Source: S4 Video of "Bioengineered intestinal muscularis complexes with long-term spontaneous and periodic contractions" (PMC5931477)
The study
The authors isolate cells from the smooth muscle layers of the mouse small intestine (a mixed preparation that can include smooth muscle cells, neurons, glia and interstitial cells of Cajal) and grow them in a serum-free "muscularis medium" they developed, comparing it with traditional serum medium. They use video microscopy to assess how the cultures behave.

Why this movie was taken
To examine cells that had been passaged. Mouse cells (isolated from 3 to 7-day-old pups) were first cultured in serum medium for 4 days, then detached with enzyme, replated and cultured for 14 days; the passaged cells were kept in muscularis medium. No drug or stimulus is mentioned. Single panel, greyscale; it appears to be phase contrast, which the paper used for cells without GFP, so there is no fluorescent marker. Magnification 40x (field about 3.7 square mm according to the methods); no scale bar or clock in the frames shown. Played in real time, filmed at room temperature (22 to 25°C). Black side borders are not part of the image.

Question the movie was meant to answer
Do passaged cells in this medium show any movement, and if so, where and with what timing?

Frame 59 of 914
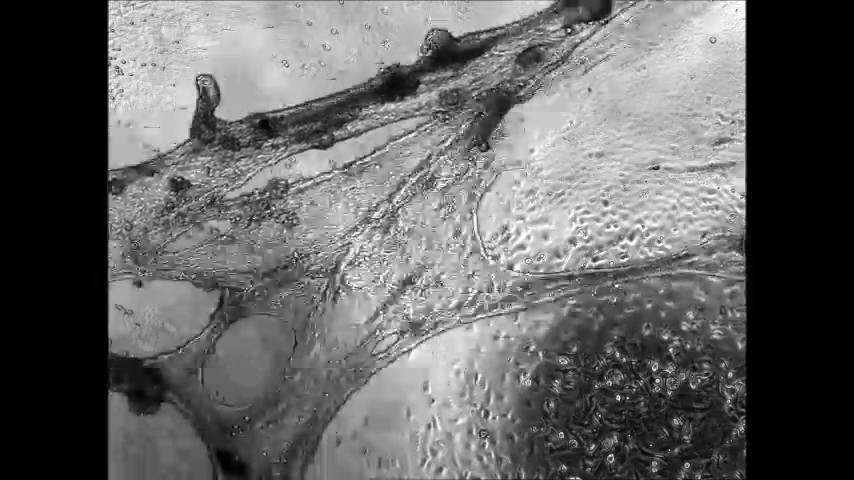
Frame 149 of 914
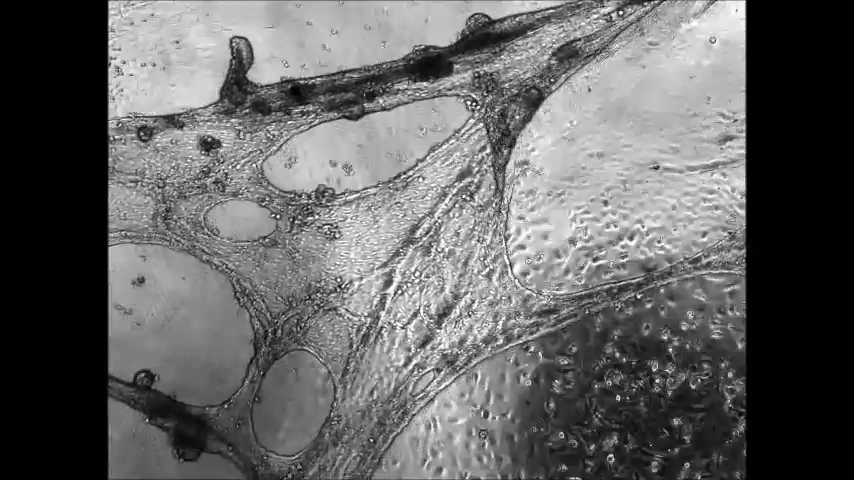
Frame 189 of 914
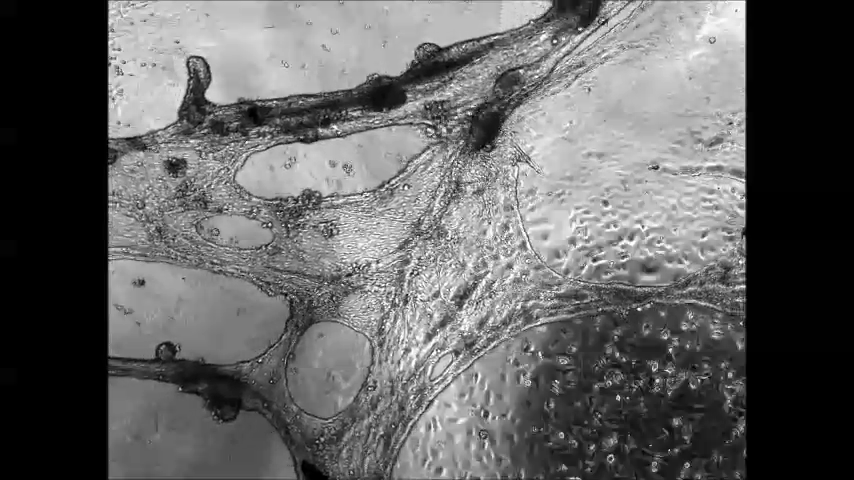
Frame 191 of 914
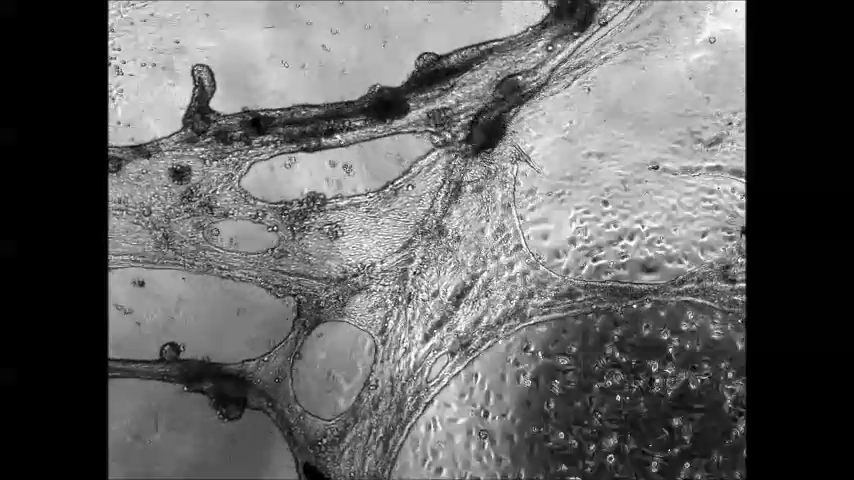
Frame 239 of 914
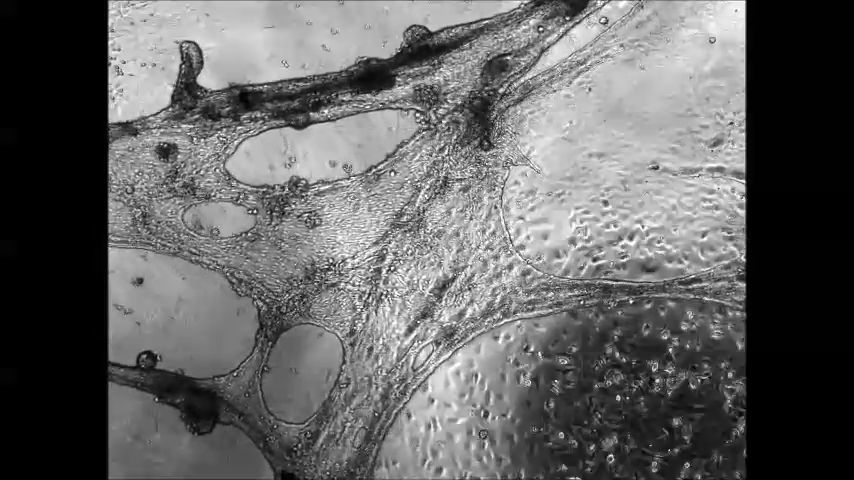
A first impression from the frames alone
The same strong left contraction occurs twice, but the sheet reopens much more slowly the second time. Seen: the contractions near frames 74 and 625 produce almost the same shape, with the elongated opening a slit, the small oval nearly closed and a dense crease above the left-hand opening. The first reopens fully by about frame 105, whereas after the second the opening is still narrow at 652 and only partly reopened at 678. The notes record a strong descent of the lower tissue during the first recovery and at most a weak one during the second. Inference: the fast reopening was largely driven by muscle pulling from below, and the slow one is nearer to the tissue's own relaxation and recoil. This natural comparison would separate active re-extension from passive relaxation. It is known that stretch can restore shortened muscle faster than unloaded recoil.

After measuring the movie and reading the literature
Muscle sheet's second reopening stalls partway
In one cultured gut-muscle sheet, a slit-like opening recovered about 2.6 times more slowly after one strong contraction than after an earlier similar one, because its reopening stalled while the tissue just below it was still lengthening, so the slow recovery was not simple passive relaxation; why it stalled is untested.

What cannot be tested comes first: there is no force or calcium record, the lower puller is off-screen, and none of four other movies opened has a comparable opening. The cause of the slow reopening is therefore open. Everything below concerns one sheet and five closures.

The observation is real. I segmented the long opening and tracked tissue landmarks in every stored frame. After the closure near frame 61 its width takes 30 frames to recover from 10 to 90%; after that near 620 it takes 78. All five segmentation settings agree. The small oval is also slower. The contractions are similar, not identical: the long slit closed to 22 px, then 34 px.

The interpretation is half right. Passive recoil does not describe the second recovery. For 46 frames the beam-to-apex span lengthens by 68 px while the slit barely widens; the other four closures show at most 2 such frames. When the span first reaches 270 px the slit is 62-69 px wide in three other closures but 49 px in this one. The slit then opens at its fastest with the lower apex moving up, the span flat and the tissue below shortening. A strong lower pull follows after 690. The small re-narrowing at 661-669 appears in the masks but only as a stall in the lip landmark, so I do not claim reversal.

The idea that pulling speeds reopening survives in weaker form. Between 50 and 75 px, the two closures reopening mostly during lower descent take 14 and 16 frames; the three others take 24, 30 and 30. Five events could separate so by chance about one time in ten, and the measures are partly coupled. Reopening at flat span is substantial in only 2 of 5 closures, so I do not claim that pulling is irrelevant.

The best account is interruption: separately timed regions share a sheet, and tissue around the slit stayed short while the rest lengthened. Active rim contraction is only one possibility. A brightness test did not support it, because the rim was about as dark in the fast recovery. Lengthwise traction fits the dip's timing, but slits widened faster during such stretch in 3 of 3 closures.

The source paper says only that passaged cells contracted similarly, and analyses frequency. Stretch-rate control of relaxation is established in cardiac muscle. What remains new is a descriptive case. Calcium imaging of the slit rim, with lower or upper-right strands cut in turn, would decide the cause.

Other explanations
1. First reader: fast = pulled from below, slow = passive recoil. Split in two.
(a) Pull speeds reopening: probability 0.5 that it contributes. For: between 50 and 75 px, the two closures with the least reopening without apex descent (E61 12%, E318 4%) take 16 and 14 frames; the three with more (E200 30%, E620 39%, E767 39%) take 30, 30 and 24. This 5 of 5 separation would occur by chance about 1 time in 10, and span contains the slit, so it is partly circular. Within-event correlation of reopening with descent is 0.82 and 0.50 in E61 and E318, but 0.13, -0.07 and 0.33 in E200, E620, E767 (smoothed, non-independent points). By 10-90% time, shallow E767 is the fastest, which does not fit.
(b) E2 is passive, unloaded recoil: 0.1. Against: the sheet is stretched 68 px during the stall and the recovery is not monotonic.
2. Lengthwise traction from the upper right narrows the slit: 0.25 as sole cause of the stall. For: beam swings right at 651-681, covering the 661-669 dip. Against: in 3 of 3 closures with lengthwise stretch, the slit widens faster during stretch than otherwise (1.21 vs 0.85, 0.52 vs 0.38, 0.90 vs 0.61 px/frame).
3. Whole left muscle active longer in E2: 0.05. Against: lip-to-apex starts relengthening 3 frames after slit closure in E2, 15 in E1.
4. Segmentation, tilt, focus or timing artefact: 0.03 for the slowing; tilt not measured.

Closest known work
Nearest opened: PMC10911597 (passages), rat cardiac trabeculae; relaxation rate depends on strain rate of a preceding stretch, and ramp stretches support faster cross-bridge detachment. Same: stretch speeds muscle relaxation, the first reader's principle. Differs: heart, imposed 1% ramps, force measured. What is left as new is descriptive: one unequal recovery in a perforated cultured gut-muscle sheet, with a stall during stretch.
PMC5931477 (source, passages opened): several contracting clusters, and epithelium stretched by them; no reopening kinetics found.
Abstract only: PMC9510985 (cardiac relaxation enhanced by lengthening velocity); PMC5269406 (length oscillation lowers airway smooth muscle force); PMC5149602 (stretch-induced relaxation of colonic smooth muscle).
Seven searches of titles and abstracts gave nothing on opening recovery in such a sheet; that is not proof of absence.

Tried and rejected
First two automatic masks lost the long opening or the oval; the oval was redone with landmark guidance, still rough near closure. Long-opening area breaks near 200-215 and 313-340, so short axis was used. Junction landmark drifted. Optical flow was tried but not analysed. S2 sample 2 and S5 PC1 explain only 14-18% of variance and were not used. Rim darkness as evidence of contraction was tested with a local brightness reference and rejected. Exponential fits were not made because E2 is not a single decay. The claim that pulling is unnecessary was narrowed after counting events.

